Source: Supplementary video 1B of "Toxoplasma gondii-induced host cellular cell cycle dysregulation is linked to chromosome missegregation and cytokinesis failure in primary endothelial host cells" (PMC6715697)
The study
The authors infect primary bovine umbilical vein endothelial cells (BUVEC) with tachyzoites of the intracellular parasite T. gondii (RH strain, five parasites per cell) and examine host cell proliferation, cell cycle phases, mitosis and cytokinesis, compared with non-infected cells.

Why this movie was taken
It belongs to the time-lapse recordings used to follow single cells through division. Cells at about 80% confluence were filmed by phase contrast on an inverted microscope with a stage incubator, starting three hours after infection. There is no fluorescent marker; everything is seen by phase contrast in a single panel. Infected layers contain both infected and non-infected cells. The text suggests this is a clip cropped from a longer recording of an infected layer, but the caption gives no condition, so a non-infected control cannot be excluded. The printed clock runs from 00:00:00 to 04:47:00 (read as hours:minutes:seconds), 42 frames, about 7 min apart. Scale bar 50 µm.

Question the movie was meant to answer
When a cell in the layer enters mitosis, how does its division proceed, and what is the outcome?

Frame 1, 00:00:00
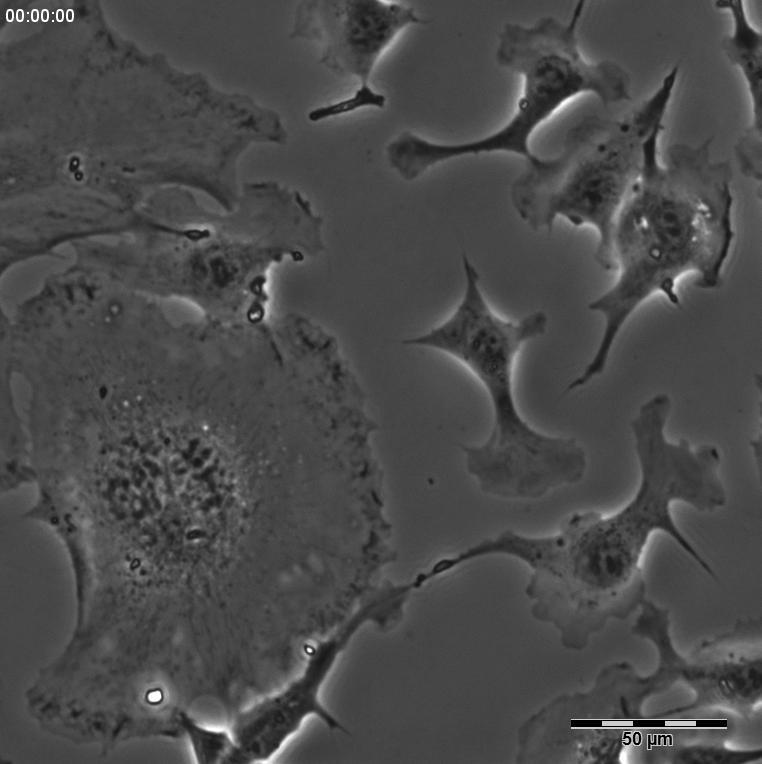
These are primary endothelial cells from bovine umbilical vein, spread on the dish by actin-rich lamellipodia and focal adhesions. Before dividing, such cells normally duplicate their DNA and centrosomes, condense their chromosomes, loosen adhesions and round up. A bipolar spindle then separates the chromatids, and an actomyosin ring cuts the cell in two. *Toxoplasma* tachyzoites invade and multiply inside a vacuole while drawing on host resources, so the experiment asks whether division still runs to completion in an infected layer.

At this moment the cells are still spread, and none shows the rounded, refractile form of a typical mitosis. Most are compact and polarised, with ruffled fronts, thin tails and a single nucleus about 15 µm across with dark nucleoli. One neighbour stands out: it spreads over more than 100 µm, and dozens of dark clumps fill a central zone some 40 µm wide, ringed by granular organelles. The clumps fall into two groups, each nearly 20 µm wide, so the cell is probably binucleate or has a bilobed polyploid nucleus, perhaps after an earlier failed division. The clumps could be many nucleoli or chromosomes already condensing, and only their later behaviour can tell. Small oval bodies about 4–6 µm long, on or in several cells, match tachyzoites in size, but phase contrast alone cannot establish their identity or whether they are intracellular.

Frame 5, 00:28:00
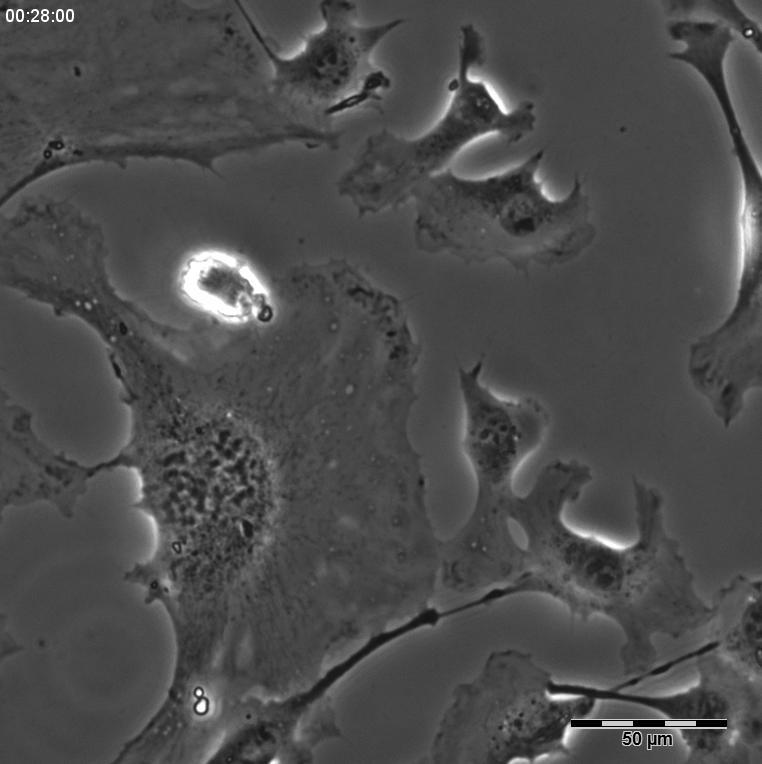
A small cell on the edge of the giant one has probably entered mitosis. It was still flat at 7 min, had drawn in and left thin retraction fibres by 14 min, and was round and highly refractile by 21 min. In other cells, Cdk1 activity loosens focal adhesions while cortical actomyosin and osmotic pressure round the cell, making room for a spindle. The cell is now oval, about 20 by 25 µm, with a dark interior. That could be condensed chromosomes, but I can resolve neither a metaphase plate nor separated sets, and rounding before death or detachment remains possible.

The giant cell stays spread while its trailing margin retracts. Its dark clumps persist without condensing further or segregating, which slightly favours nucleoli or multiple nuclei over mitotic chromosomes, though a prolonged prophase is not excluded.

Elsewhere, two touching cells pulled apart, one travelling nearly 30 µm as their last contact broke after 14 min, which fits contact inhibition of locomotion.

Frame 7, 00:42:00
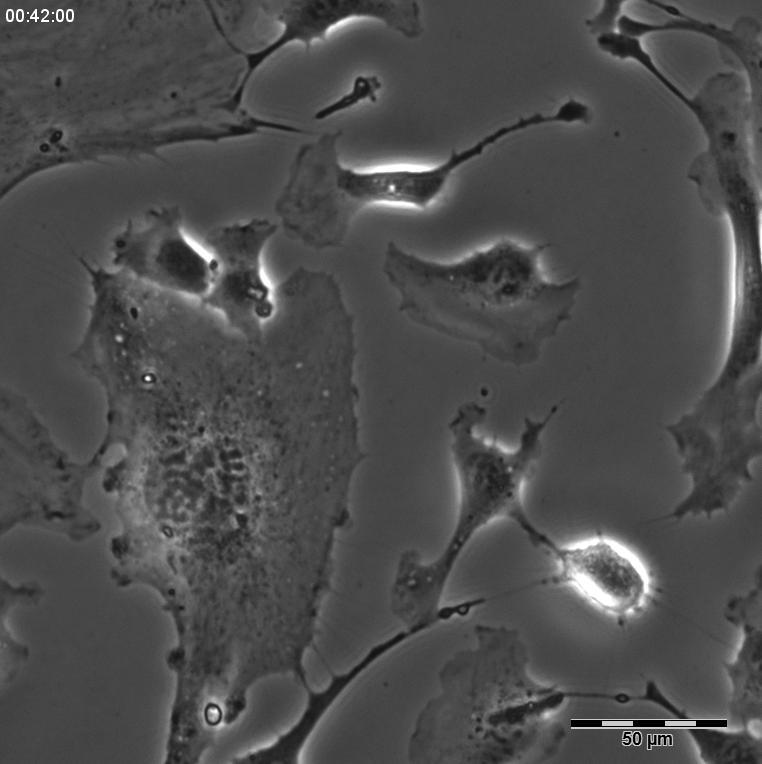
The small rounded cell was indeed in mitosis: it has divided in two, which rules out the death or detachment I left open. By 35 min a deep furrow had cut it into two similar lobes, presumably through an actomyosin ring closing between separated chromosome sets. By 42 min both daughters had flattened and were putting out ruffles, as expected when Cdk1 activity falls and adhesions re-form. From full rounding to furrow took only about 14 min, with no sign of mitotic arrest. The daughters still touch, with a small dark body between them that may be a midbody, so ingression looks complete but abscission is unproven.

A second cell, right of the giant one, has probably entered mitosis. It was drawing in at 35 min and is now oval and refractile, held by retraction fibres; no chromosome plate is resolved.

The giant cell narrows as its free margin retracts, but its clumps neither align nor separate, further favouring interphase.

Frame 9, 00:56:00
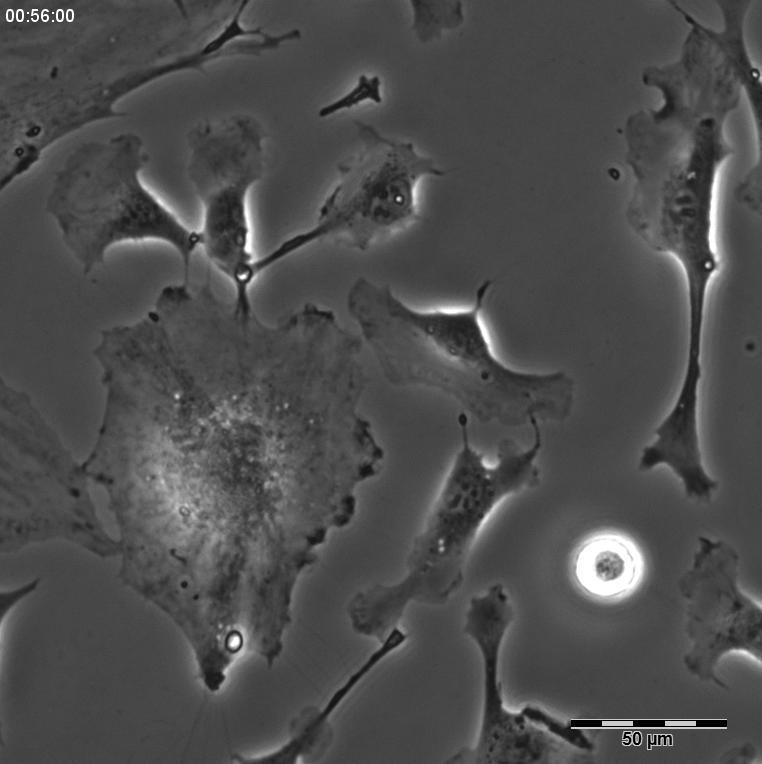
The second cell is now very probably in mitosis. By 49 min it had released most of its attachments and become a strongly refractile sphere, and at 56 min it is still round, about 22 µm across, with a dark granular centre. Neither plate nor furrow is resolved, but only about 7 min since full rounding is no evidence of arrest.

The giant cell needs a correction: its separate clumps have faded within 14 min into a granular dark centre with a brighter surround, while its long tail retracted, so mitotic entry is again plausible. Nucleolar disassembly and nuclear envelope breakdown would explain this, though thickening or a focus change could also blur the clumps.

The first pair's daughters spread lamellae away from the giant cell. A small body persists between them, so abscission remains unproven. A migrating neighbour touched one daughter at 49 min, then narrowed its contacting front to a tail and spread around its nucleus, fitting contact inhibition of locomotion.

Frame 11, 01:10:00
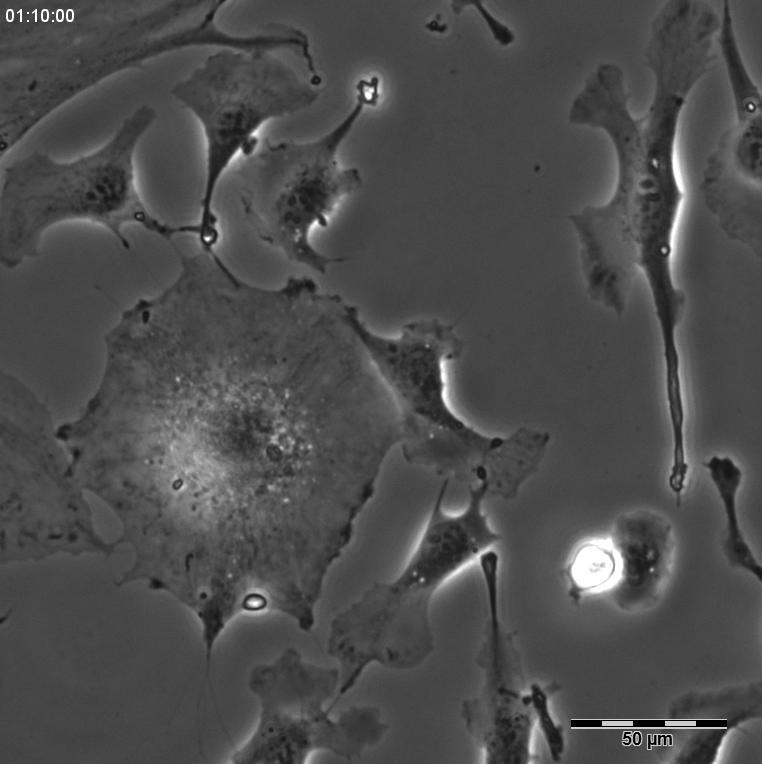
The second rounded cell has completed furrowing, confirming that it was in mitosis. At 63 min it was two similar, blebbing lobes, each with a granular centre, only about 14 min after rounding fully, again without arrest. In other cells, polar blebs relieve cortical pressure while the actomyosin ring closes. By 70 min the daughters differ: one has flattened into a broad lamella, while its sister remains round and refractile. Uneven adhesion or delayed mitotic exit could explain this; one frame cannot show that the round daughter is failing.

The first pair have crawled apart, and dark nucleoli are visible again, so their nuclei have probably re-formed. A thin beaded strand still seems to join them, leaving abscission unproven.

The giant cell has stayed spread, its ruffled free margin advancing into a smooth lamella. Its dark centre looks more compact, which could be chromosomes gathering, but no plate is resolved.

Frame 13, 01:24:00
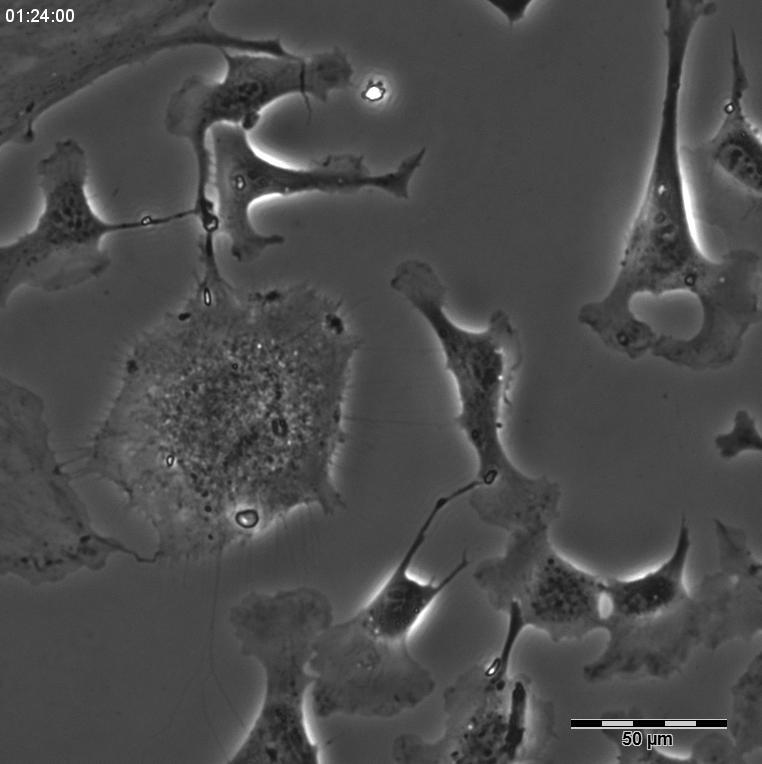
The giant cell is now drawing in from nearly all sides, which most resembles the start of mitotic rounding. It was still widely spread at 77 min, though peeling off its neighbour. By 84 min it had shrunk from about 100–110 to 85 µm across, leaving fine retraction fibres anchored where its edge had been. Its dark centre has not tightened into a plate: dark and bright granules now mix across a wider, coarser field. Nuclear envelope breakdown, letting organelles enter the former nuclear region, would fit, but stress contraction would also shrink the cell and no chromosomes are resolved.

The round sister in the second pair had only been slower, not failing: it was flat by 77 min. Both daughters now pull apart with lamellae facing outward, yet a narrow bridge remains beside a cell-free gap.

The first pair's strand has stretched to about 35 µm as the daughters migrate, with an oval body at one end. It is probably the persistent intercellular bridge, so abscission is still pending in both pairs.

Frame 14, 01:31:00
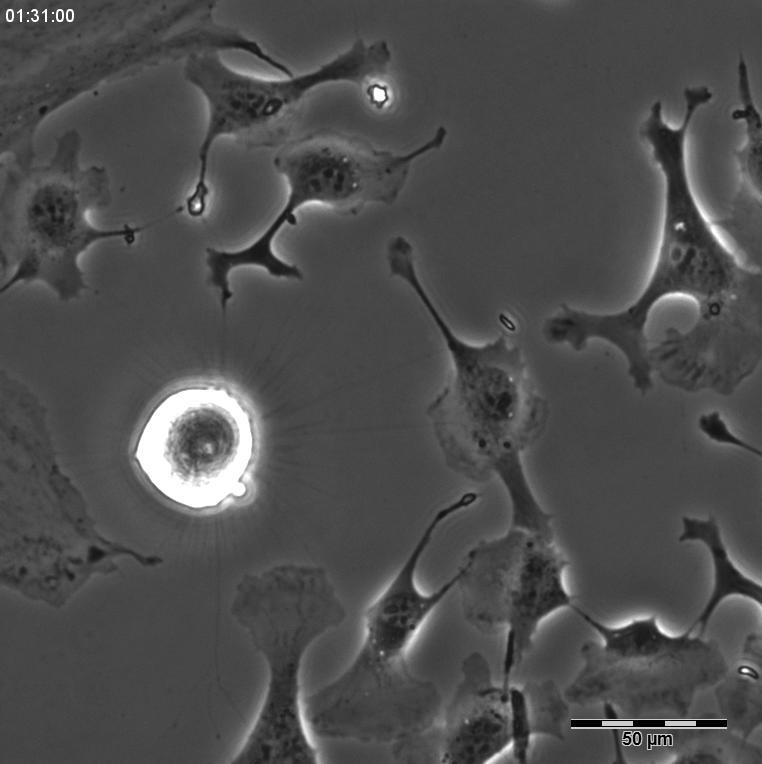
The giant cell has rounded up, so mitosis is now by far the best reading and my earlier leaning toward interphase was wrong. Within 7 min it collapsed from about 85 µm across to a highly refractile near-sphere of about 38 µm, leaving retraction fibres radiating to its old footprint. In other cells, such fibres anchor the rounded cell and help orient its spindle. Against the 22 µm second cell, it holds roughly five times the volume, which fits an abnormally high DNA content but does not prove it; several centrosomes, and so a multipolar spindle, are a real possibility. The cell is too thick to resolve chromosomes in its granular centre. The small bright bead on its side is probably not an apoptotic bleb: a refractile body of similar size already sat at the lower margin of the spread cell at 01:17 and 01:24. Only division or later fragmentation will settle the cell's fate.

The first pair's strand has thinned and now appears to end just short of the sister's bulbous tail tip, so the bridge has probably parted, although a finer thread could remain.

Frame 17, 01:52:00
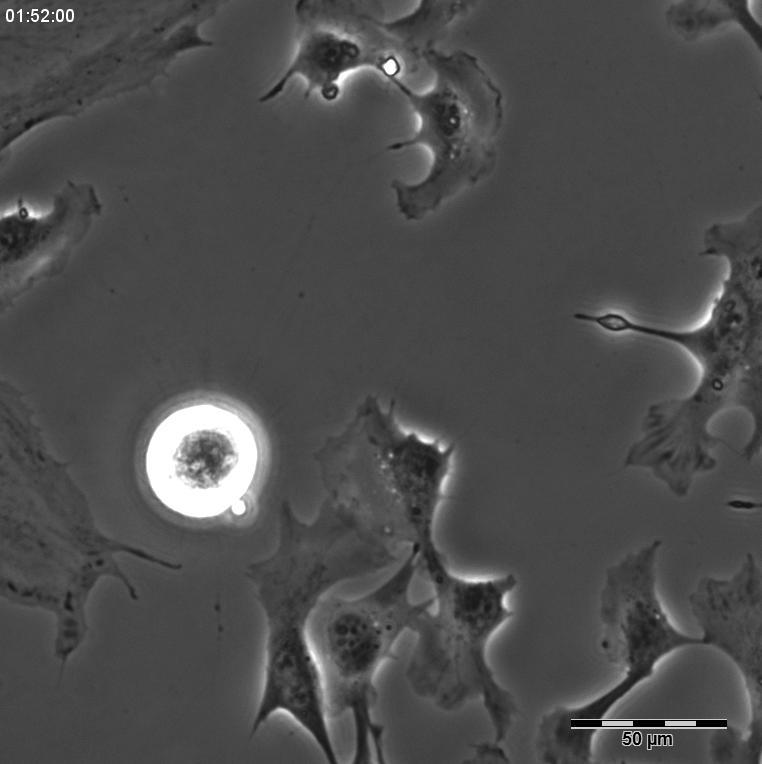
The giant cell is holding in mitosis. It has stayed fully round for at least 21 min without a furrow, whereas both smaller cells were cleaving about 14 min after rounding. Its last corner has been pulled in, leaving a smooth sphere about 37 µm across with fainter retraction fibres, as expected of a tense actomyosin cortex. Its centre has become coarser and patchier, but no plate or spindle poles are resolved. Many chromosomes, or extra centrosomes, would probably take longer to attach correctly, and the spindle assembly checkpoint would then delay anaphase. This is a delay relative to its neighbours, not yet proof of arrest. The cortex is not blebbing, which speaks against active apoptosis; the one bead on its side is unchanged and is probably the refractile body that rode on the spread cell.

The first pair has now separated: the sisters crawled tens of micrometres apart, no strand spans the gap, and one drew its bulb-tipped tail back to the cell body. Their bridge has therefore almost certainly been severed, though traction rather than regulated abscission could have broken it.

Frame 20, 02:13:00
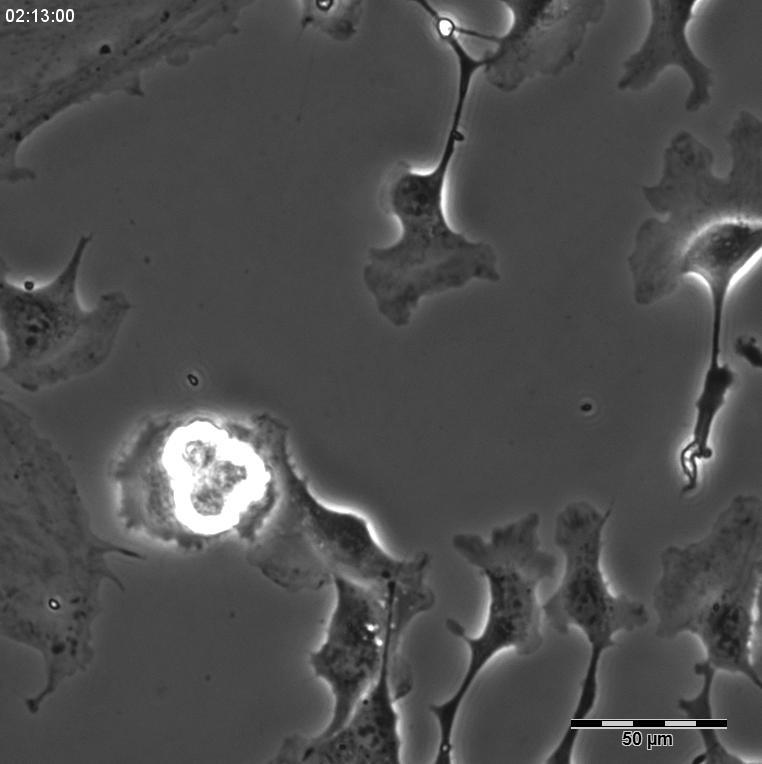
The giant cell has left mitosis and is trying to divide in three, so its hold was a delay, not a permanent arrest. It was still a smooth sphere at 01:59, with coarse streaks in its centre. By 02:06, about 35 min after rounding against 14 min in its neighbours, its cortex was indenting at several places. Now three lobes surround three separate granular centres. Actomyosin furrows normally form between spindle poles, so this pattern points to a multipolar, probably tripolar, spindle built on extra centrosomes. Spindle and chromosomes remain unresolved, so unequal chromosome shares are likely but unseen.

A thin, ragged lamella already spreads beyond the lobes to about 50 µm, as expected when Cdk1 activity falls and adhesions re-form. This orderly re-spreading argues against apoptotic fragmentation. The furrows look incomplete, with the lobes still joined at the middle, so three daughters, fewer, or regression into one multinucleate cell all remain possible.

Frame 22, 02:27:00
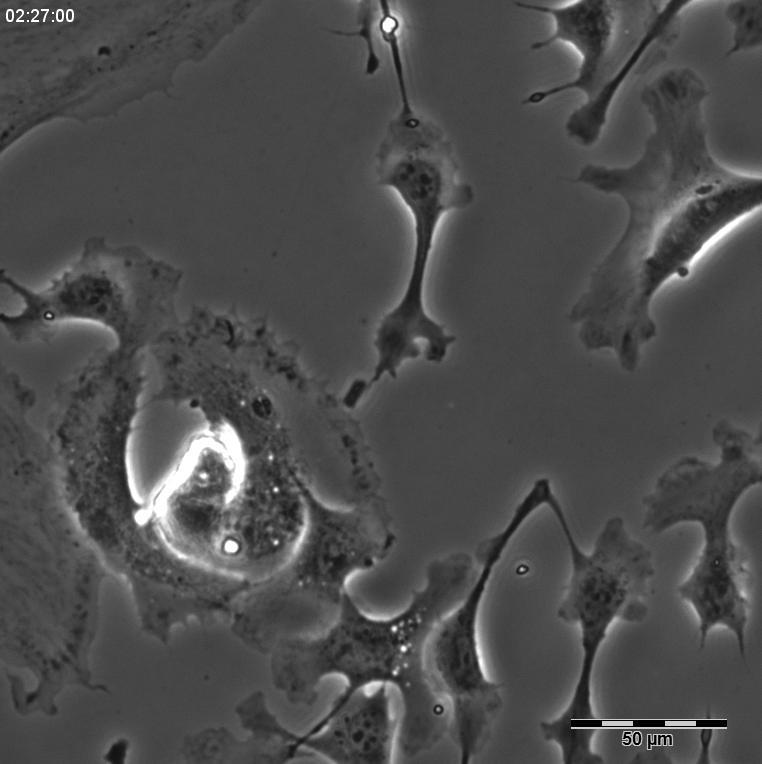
The giant cell is leaving mitosis unevenly, its lobes re-spreading at different times while at least one cleavage becomes a real gap. By 02:20 two lobes had flattened into broad granular territories on either side, while the third stayed a refractile dome about 25–30 µm across. Now that dome is sinking and spreading too, much as the slower sister did in the second pair, as adhesions re-form and cortical tension falls. The total footprint has grown to about 110 µm.

Bare substrate has opened between one crescent-shaped territory and the rest, with a small refractile bead at their junction, so probably a daughter is being pulled free by traction. The boundary between the dome and the other territory has become less distinct; overlap or furrow regression could explain that, so two or three daughters remain possible. Re-formed nuclei are not yet resolved.

A dark, subdivided body about 7 µm wide lies in one flattened territory. A similar body sat beside the giant cell's dark centre at 01:10–01:24, so it was probably carried through this mitosis, which makes a new micronucleus unlikely. A vacuole holding a few tachyzoites is possible; phase contrast cannot say.

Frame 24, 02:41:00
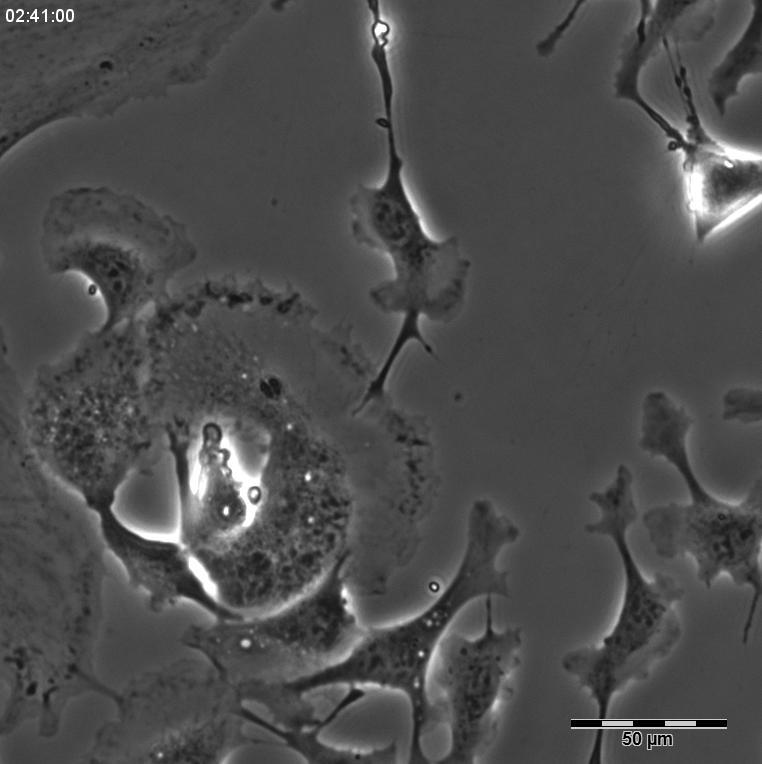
The giant cell's three-way cleavage is resolving unevenly: one territory is separating while the other two probably merge again. The dome sank within 7 min, and its boundary with the adjoining territory gave way to continuous granular cytoplasm about 55 µm across, behind a broad smooth lamella. A raised, beaded ridge marks where they met. A furrow that loses its anchorage regresses like this, leaving a binucleate or multinucleate daughter, although one lobe overlapping the other is not excluded. Dark clumps reappear in the merged part, possibly nucleoli in re-forming nuclei, but no nuclear envelope is resolved.

The crescent-shaped territory is itself being drawn into two parts. Most of its granular content has gathered into a compact body beside a widening gap, while a narrow dark neck leads from it to a stretched strip lying where the crescent's lower arm had spread, still touching the main mass. The strip could be cytoplasm in a bridge or a separate piece of the cell, so abscission is unproven and the number of daughters stays open.

Elsewhere, a large spread neighbour collapsed within 7 min into a refractile form with retraction fibres. This may be mitotic rounding, but contact-triggered retraction fits too.

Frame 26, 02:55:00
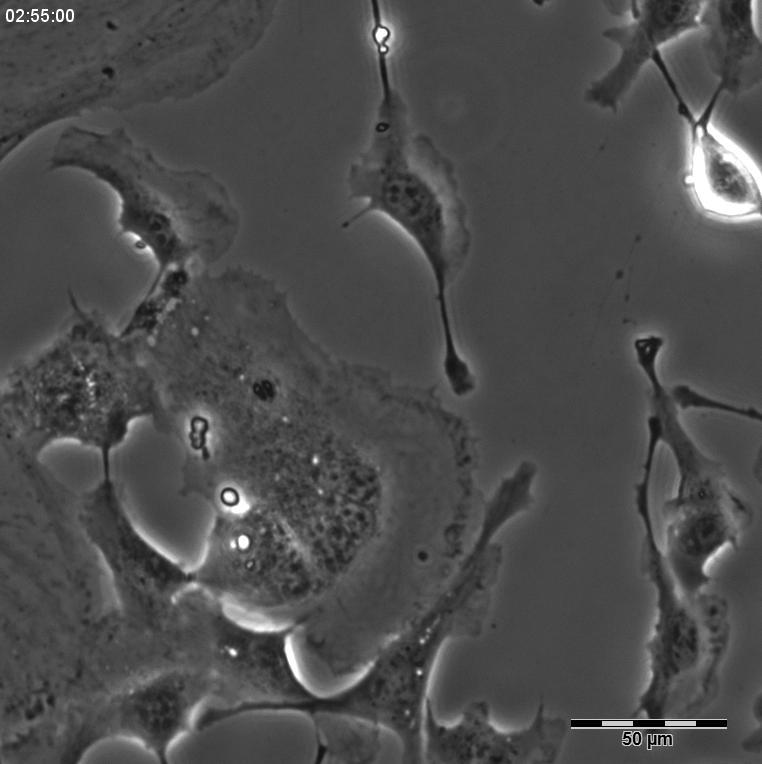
The giant cell's daughter mass is settling back into interphase form, and its second cleavage looks increasingly failed. The last raised, refractile part still stood up at 02:48 but was nearly flat by 02:55, leaving a few refractile beads, probably blebs or membrane remnants. Two granular fields now lie side by side across a pale seam under 20 µm long, and beyond its ends their cytoplasm looks continuous. That favours furrow regression and a multinucleate daughter over simple overlap, though no nuclear envelopes are resolved. The outer lamella has advanced by 10–15 µm, as expected when adhesions re-form.

The stretched strip is more than a bridge. By 02:48 it had widened into a body with its own dark granular centre, and its neck to the compact crescent daughter thinned to a fine strand by 02:55, while a point still touches the main mass. No separate cell was visible there before the division and it grew out of the crescent's footprint, so it is probably a third, small piece of the giant cell, perhaps with its own nucleus.

The collapsed neighbour is now pear-shaped and strongly refractile, still tethered. Mitosis is likelier, but no plate or furrow is visible.

